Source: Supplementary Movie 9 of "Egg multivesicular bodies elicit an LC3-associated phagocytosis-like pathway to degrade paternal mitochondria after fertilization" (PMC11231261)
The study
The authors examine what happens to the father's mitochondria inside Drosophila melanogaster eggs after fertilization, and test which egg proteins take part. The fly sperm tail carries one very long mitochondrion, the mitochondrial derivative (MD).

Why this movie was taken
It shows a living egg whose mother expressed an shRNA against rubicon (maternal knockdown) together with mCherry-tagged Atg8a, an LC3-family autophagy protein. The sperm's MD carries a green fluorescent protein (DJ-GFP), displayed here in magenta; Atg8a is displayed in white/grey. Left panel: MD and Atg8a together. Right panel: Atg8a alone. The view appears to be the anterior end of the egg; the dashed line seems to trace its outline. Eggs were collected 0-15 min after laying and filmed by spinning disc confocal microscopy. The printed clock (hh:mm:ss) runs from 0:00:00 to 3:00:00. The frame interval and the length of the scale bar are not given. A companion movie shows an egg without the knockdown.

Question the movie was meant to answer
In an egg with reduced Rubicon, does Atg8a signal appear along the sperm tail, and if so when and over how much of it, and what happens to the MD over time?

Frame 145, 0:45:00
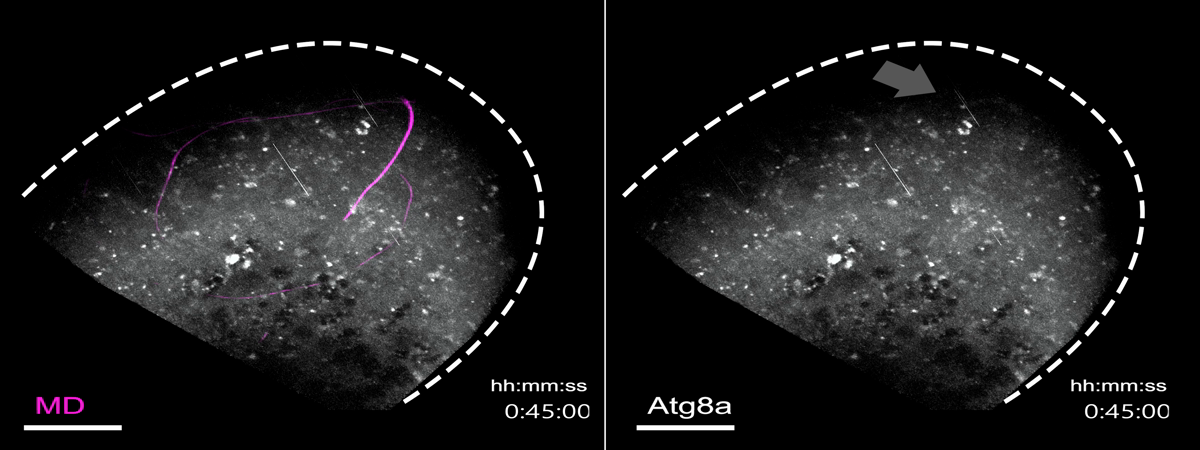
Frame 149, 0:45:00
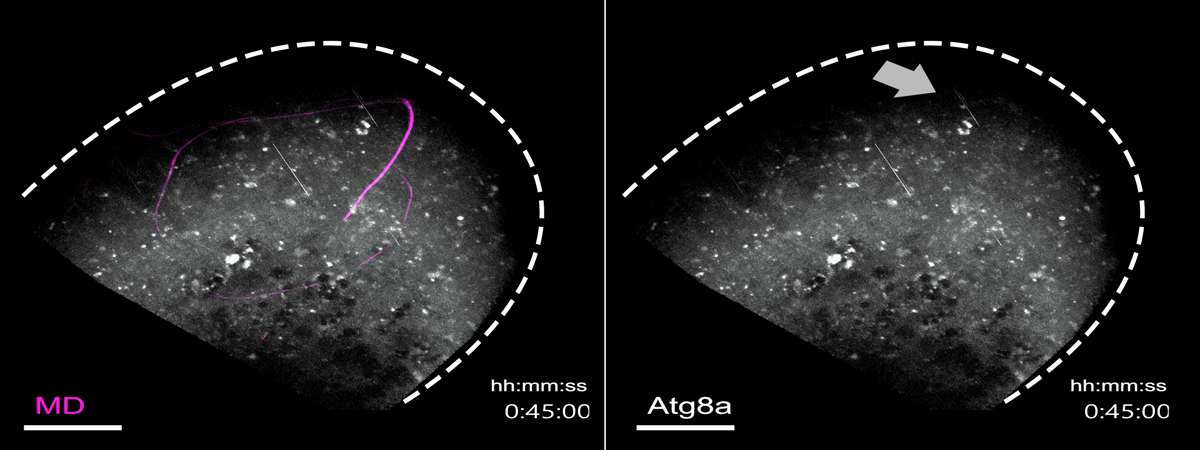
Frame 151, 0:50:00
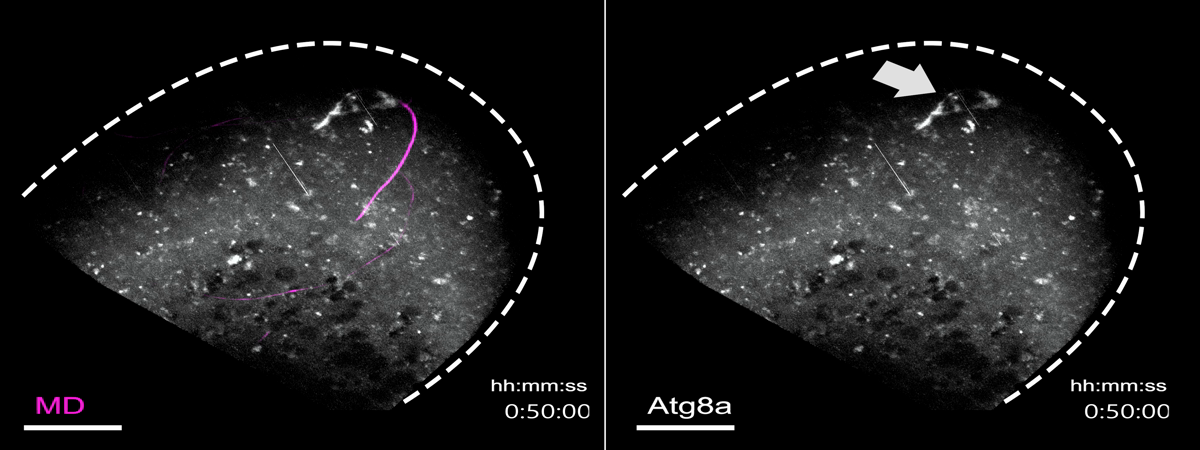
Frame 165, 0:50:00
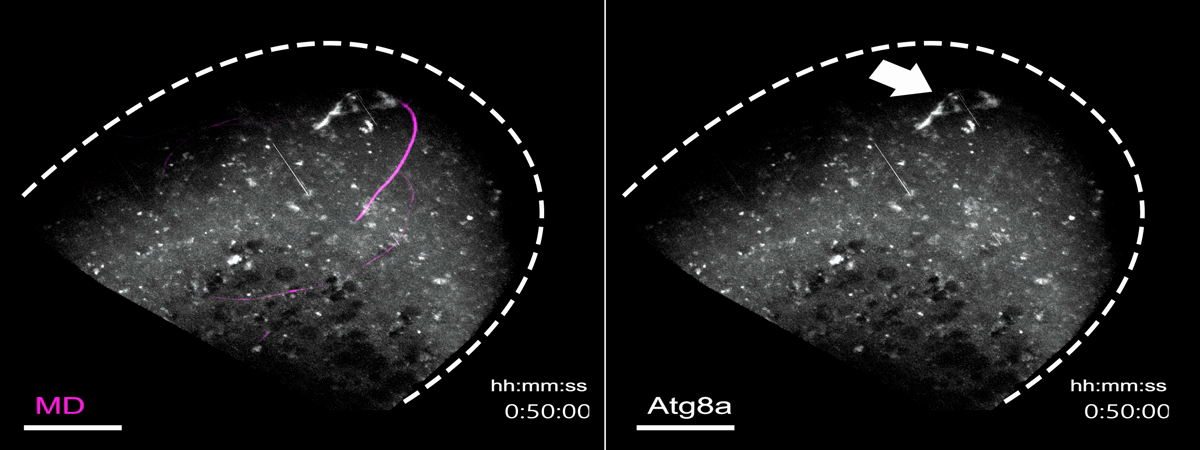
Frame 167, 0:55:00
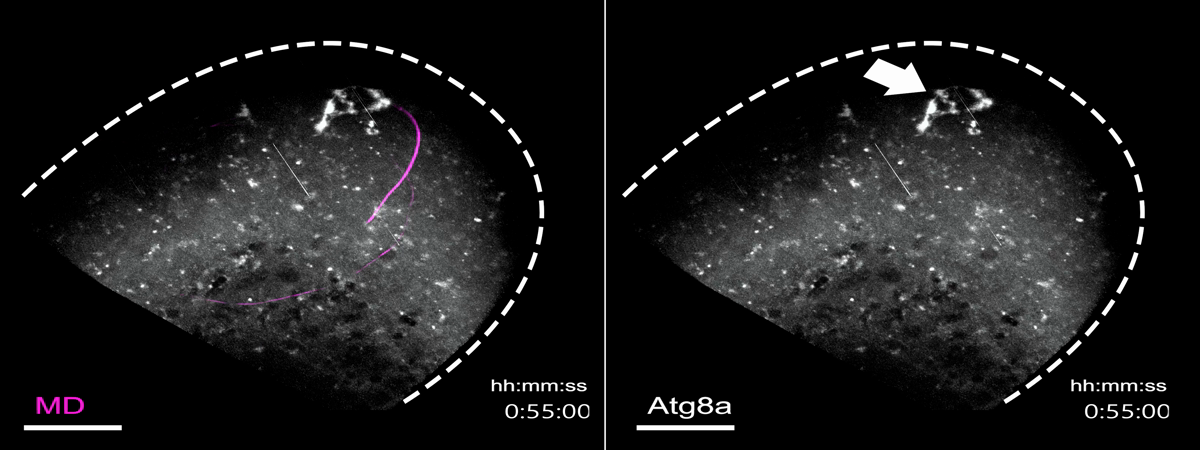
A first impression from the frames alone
Atg8a builds a sudden open mesh where DJ-GFP has faded, while the bright MD beside it stays bare. Seen: at 0:45 Atg8a at this site is barely above background. At 0:50 it is a bright branching strip plus a hazy patch, at 0:55 an open mesh, and at 1:00 sharp struts around a closed loop with one thin bar aimed at the MD tip. The thick MD stretch next to it shows no Atg8a line. Known: Atg8/LC3 can be conjugated to existing single membranes, and the companion egg without the knockdown shows fine lines on the tail by 0:20. Inference: with Rubicon reduced, Atg8a may arrive late and as clustered or branched membranes on a short, already altered segment instead of a thin tail-following coat. Membranes gathered beside the tail, or a structure rising into focus, remain possible.

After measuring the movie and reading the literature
Late Atg8a "mesh" begins on a tail loop
In one egg with reduced Rubicon, the sudden net of the autophagy protein Atg8a near the front surface starts on a folded loop of the sperm tail that the movie's display hides but the authors' own supplementary figure shows.

What cannot be tested comes first: there is one knockdown egg, one image per 5 minutes, no axoneme marker, and no readable mitochondrial image for 0:55-1:00, when the mesh is fullest.

The fly sperm tail carries one long mitochondrion (MD). Egg vesicles form a sheath around it, the sheath acquires Atg8a, and the MD is degraded. The first reader saw an Atg8a mesh in an egg with reduced Rubicon, where the MD signal had gone, beside a bare bright stretch.

The mesh is real in three of three images: bright area rises from 110 pixels to 334, 663 and 763 without a jump in focus or brightness. The thick MD is bare in the same three, 1-6 grey levels above its flanks; a finer profile allows about 10, unchanged from before the event.

The faded MD is a display effect. Raised contrast shows a strand and loop at 0:45. Supplementary Fig. 7b, at 50 minutes, shows an MD arch crossing a straight strand, with four of five Atg8a parts on them and one short strut off. Much of the arch top and strand carries little Atg8a. The numerical overlap with the 0:45 strands is 56-68% at 0:55 against 3-5% in shifted controls, beyond chance in six of six settings; it falls short at 0:50 (p 0.065-0.088), is mixed at 1:00 (three of six) and absent at 1:05. I infer that the mesh starts as a coat on a folded tail and then leaves it as vesicles: from 1:05 it is beads, resembling the vesicle strings described in ordinary eggs.

Two measurements favour the reader. Struts thicken from control-like to about 1.5 times control width after 0:50, if the scale bars match, and neither other movie opened shows so thick a mesh. Against them, two fixed non-knockdown eggs show thick looped Atg8a on the tail, so a thin coat is not the only normal form. Whether Rubicon loss alters the shape is untested.

The paper reports the event: the movie legend and Supplementary Fig. 7b mark it, and the text states late recruitment to a few short segments. Fig. 7 shows reduced Atg8a in 15 knockdown eggs against 20 controls, and Supplementary Fig. 5 shows fewer sheath vesicles, not none. The nearest separate paper opened, on glia, concerns another cargo. Only the shape in one egg is left as new. I file this as in the source paper, of low interest.

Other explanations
1. Distinct branched membrane gathered beside the tail because of Rubicon loss. For: inner strut off MD, 1.5-fold thickening after 0:50, 0 of 2 other movies with such thick struts. Against: 4 of 5 parts on MD at 0:50; thick looped coats in 2 fixed non-knockdown eggs. About 0.12 as the main cause.
2. Structure moving into the imaged volume. For: the tail loop itself is first seen at 0:45. Against: no focus jump, growth over three images. About 0.2 as a contributor to abruptness, 0.03 as the whole explanation.
3. Unrelated autophagosomes or polar-body material. Against: overlay with MD. About 0.03.
4. Display artefact. True for the missing MD: at 1:25 the movie has 0 MD pixels while the figure at 85' shows a long MD. False for the Atg8a mesh (under 0.02).

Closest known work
PMC11231261 (source, opened): same egg, event, timing and reading; left over is only the mesh shape, thickening and beading, in 1 egg.
PMC10227080 (opened, passages): nearest separate paper; Rubicon-dependent Atg8a conjugation on glial phagosomes in Drosophila; same pathway, different cargo; no mesh on a sperm tail in the passages read.
Abstracts only: PMC6688089 (Rubicon-dependent Lc3 on Salmonella phagosomes, zebrafish), PMC10874384 (C. elegans paternal organelles, ALLO-1/IKKE-1), PMC9057630 (mouse, Rubicon not required for LAP).

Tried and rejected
Mesh overlap with same-time movie MD: 0%, because the movie's scaling leaves almost no MD there while the figure shows it at 50'; uninformative at 0:55-1:00, where no figure panel exists. Right-panel mesh profile: contaminated by the white arrow. First frame-difference script failed (missing module). Movie 7 at low magnification missed the tail lines; the enlarged Atg8a panel shows them. Searches found no separate report of an Atg8 mesh on a sperm tail.

